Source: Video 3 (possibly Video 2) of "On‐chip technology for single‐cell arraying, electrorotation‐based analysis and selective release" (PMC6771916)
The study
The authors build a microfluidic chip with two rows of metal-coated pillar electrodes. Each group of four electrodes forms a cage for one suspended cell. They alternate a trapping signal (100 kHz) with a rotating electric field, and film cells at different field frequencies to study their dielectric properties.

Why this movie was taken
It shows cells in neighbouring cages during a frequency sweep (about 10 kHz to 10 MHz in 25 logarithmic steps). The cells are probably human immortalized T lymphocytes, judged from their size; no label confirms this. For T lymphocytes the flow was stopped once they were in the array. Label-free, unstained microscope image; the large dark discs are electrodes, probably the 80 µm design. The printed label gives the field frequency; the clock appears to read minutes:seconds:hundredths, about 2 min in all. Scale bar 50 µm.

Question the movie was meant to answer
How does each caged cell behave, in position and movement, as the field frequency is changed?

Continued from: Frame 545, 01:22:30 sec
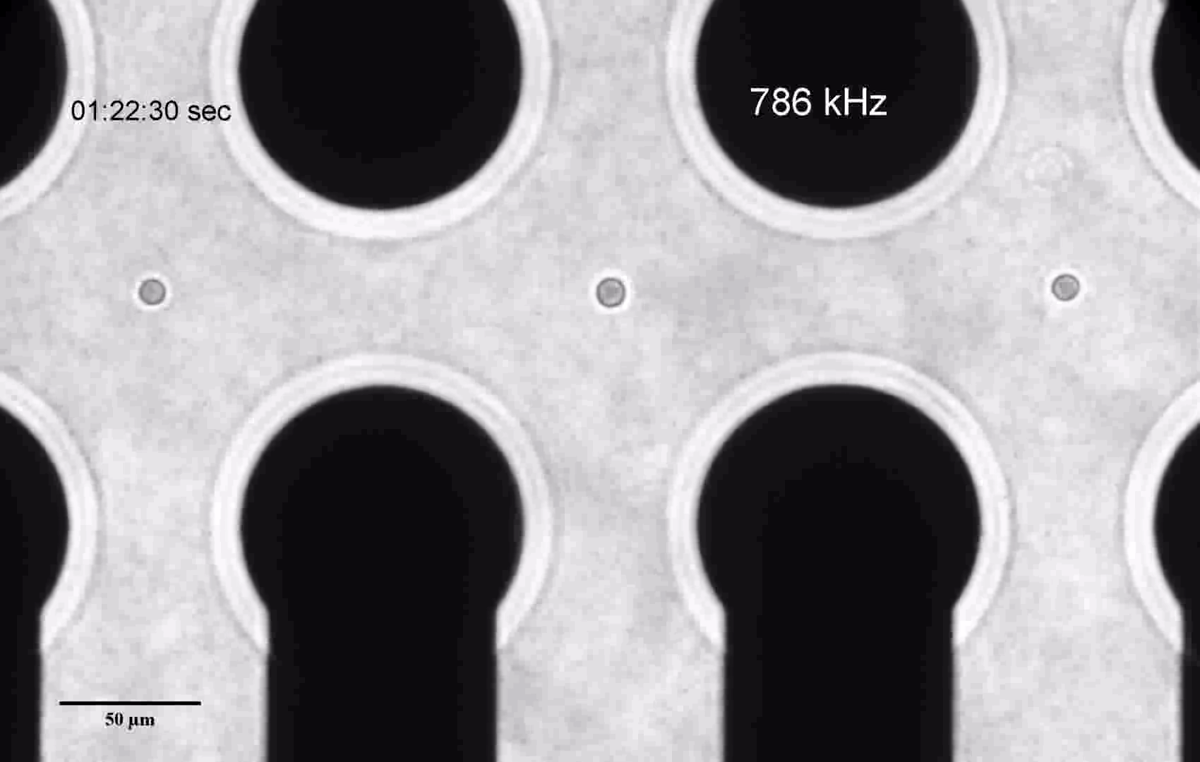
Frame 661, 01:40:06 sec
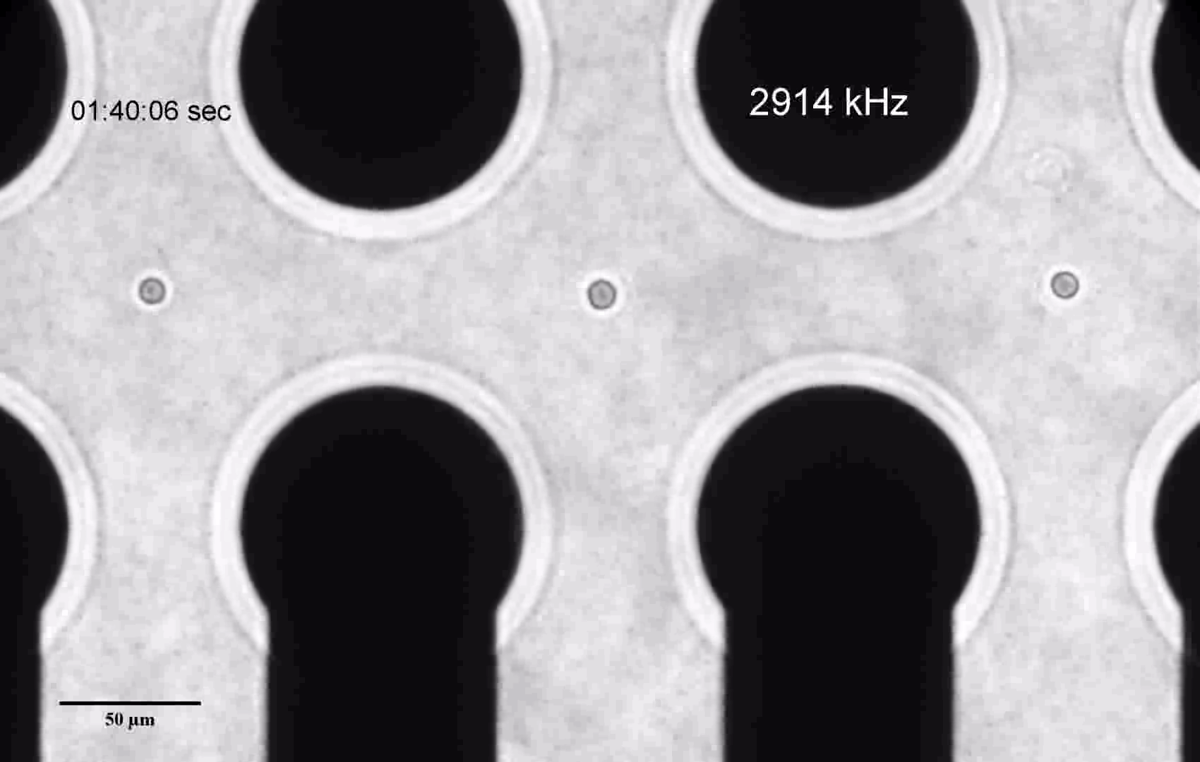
The middle cell is shifted off its cage centre as the field reaches 1217 kHz, jumping about 3 µm toward its left neighbour at that frequency change, within about 0.3 s by the clock. It then stays within about 0.3 µm through 1883 and 2914 kHz, although its neighbours jump again: both move about 2 µm away from the midline at 1883 kHz and 0.7–0.9 µm back at 2914 kHz. Diffusion cannot produce such a jump, and uniform flow cannot move neighbours while leaving one still. A local force moved the middle cell, or filming was interrupted; its stillness afterwards suggests that it now touches the floor or sits in a stiffer trap.

Its look changes at the same time and stays changed: a darker centre and rim with a faintly angular outline, while the electrodes stay equally sharp. It may have changed height, or its contents may scatter light differently; this view cannot say.

Turning becomes harder to detect. The right cell probably still turns clockwise at 786–1883 kHz, but by 2914 kHz no turning is seen in any of the three. HeLa and M17 cells in the companion sweep likewise slow toward rest near 2.9 MHz without a clear reversal. At these frequencies the membrane should be largely bypassed, so membrane torque fades; whether cytoplasmic ions then turn the cells with the field is not shown. No cell visibly swells or blebs.

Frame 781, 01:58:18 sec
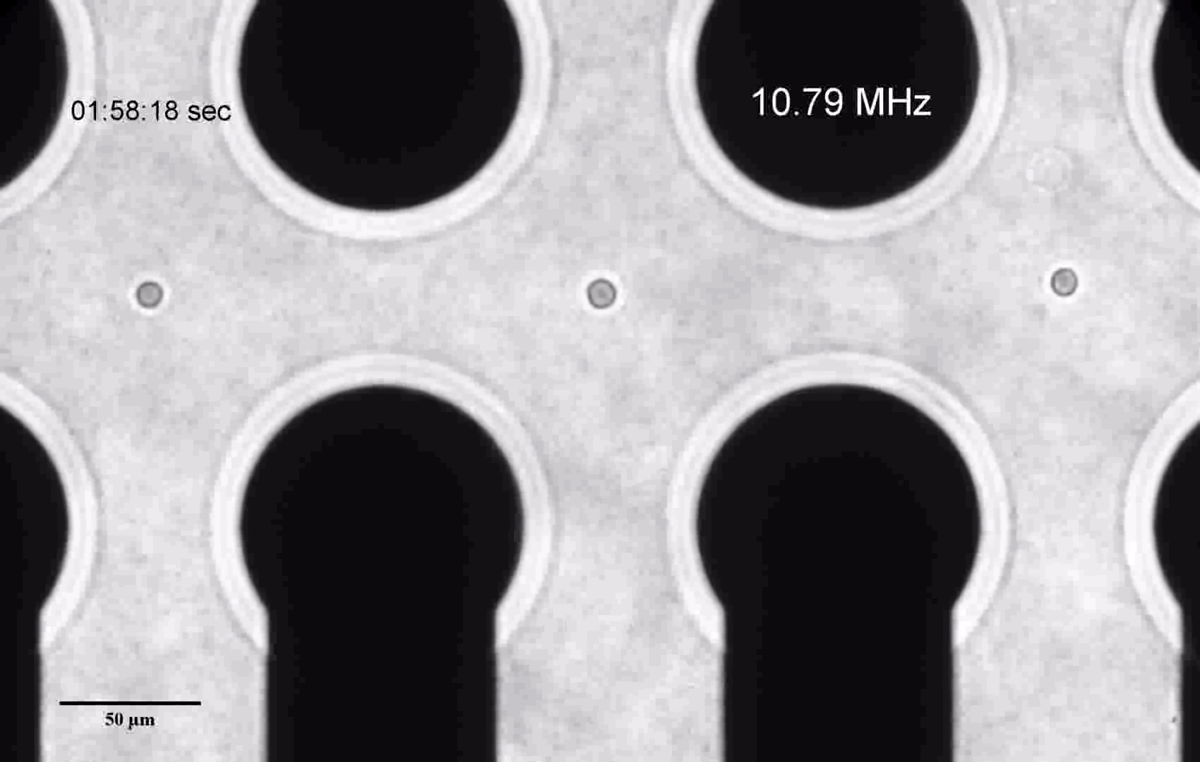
The cells finish still caged and no longer turning detectably as the field rises from 2914 kHz to 10.79 MHz, the top of the planned sweep. At 4509 kHz the left cell jumps about 2 µm toward the midline and 1 µm along the row, while the middle cell holds its place about 2 µm off its cage centre. At 6978 kHz all three move 0.4–1.1 µm toward the upper row. The right cell ends about 1 µm farther out, roughly 5 µm off the midline, so any centring force on it is weak or offset. These jumps coincide with frequency changes and are too fast for diffusion and too unequal for uniform flow.

Between jumps all three are stiller than at most lower frequencies, wandering by only about 0.1 µm, and all look darker, the right cell least, with slightly heavier rims. Contact with the floor after weaker levitation would explain both, but a change in the cells' optical density is not excluded.

At 10 MHz, current should pass the membrane easily, and cytoplasmic conductivity probably sets the polarization. In poorly conducting media, lymphocyte-like cells can turn with the field here, but the internal shading of these cells stays fixed within each step, so any turning is too slow or too weakly marked to see. Apparent diameter is 2–3% larger than at the start, no more than the heavier rims could account for; the smooth outlines show no gross swelling or blebbing.

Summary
Each cell probably behaves as an insulating membrane around conductive cytoplasm. From other work, a rotating field induces polarization that lags and so turns the cell: against the field while membrane charging dominates, with a possible reversal once current reaches the cytoplasm. The 100 kHz signal, meanwhile, should push cells toward cage centres.

Three single cells stayed almost still at 10 kHz (00:00–00:05). From then on they moved in jumps, typically about 1 µm and up to 3 µm, that fall exactly on the frequency changes, with under a micrometre of wandering in the roughly 5 s at each frequency. Several jumps were shared and reversed at the next frequency or soon after: outward at 22, 77, 137 and 265 kHz. From about 77 to 508 kHz (00:36–01:22) faint internal shading turned at roughly 50° per second, clockwise in the outer two cells and anticlockwise in the middle one. At 1217 kHz (01:27) the middle cell jumped 3 µm toward its left neighbour and then stayed put. By 2914 kHz turning was no longer detectable. At 10.79 MHz (01:58) all remained caged, 2–3 µm from their starts, and looked somewhat darker.

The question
The movie answers partly: clearly for position, faintly for rotation. Each cell stays in its own cage from 10 kHz to 10.79 MHz, and none reaches an electrode or leaves (compare 00:00:00 with 01:58:18). Positions change in steps at frequency changes, without a simple dependence on frequency. Such steps are too fast for diffusion; the trapping signal between frequencies probably resets the cells, as in another chip where each cell is recaptured after every frequency (PMC8433418), but cuts in the filming cannot be excluded. Rotation emerges only when the three cells and several frequencies are considered together: present at about 77–508 kHz, uncertain below and around 1–2 MHz, undetected from 2.9 MHz. HeLa and M17 cells in a companion sweep turn plainly and slow toward rest near 2.9 MHz, which supports this reading. Peak frequency and direction relative to the field cannot be read, so membrane capacitance and cytoplasmic conductivity cannot be derived here.

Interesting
1. Neighbouring cells appear to turn in opposite senses at mid-frequency. Neighbouring cages share electrodes, so their fields probably rotate oppositely. Moderate confidence in the opposite senses, low confidence in the speed of any one cell. Test: film granular or nuclear-stained cells in adjacent cages at higher magnification, and reverse the field's direction.

2. The jumps at frequency changes are strongly shared across the row of cages: all three cells move together toward or away from the midline, while along the row the outer two move alike and the middle one does not. This points to field or flow pulses whose pattern alternates between cages rather than to random drift. The pattern is clear, its cause uncertain. Test: film continuously through the trapping phase, with beads as controls.

3. From about 1 MHz the cells become darker and wander less, the middle cell first and most clearly, while the electrodes stay sharp. The cells may sink to the floor as negative dielectrophoretic support weakens, or their contents may change; there is no blebbing or gross swelling. Moderate confidence in the change, low in its cause. Test: measure cell height by focus stepping, add propidium iodide and a calcium indicator, and sweep back down to see whether it reverses.

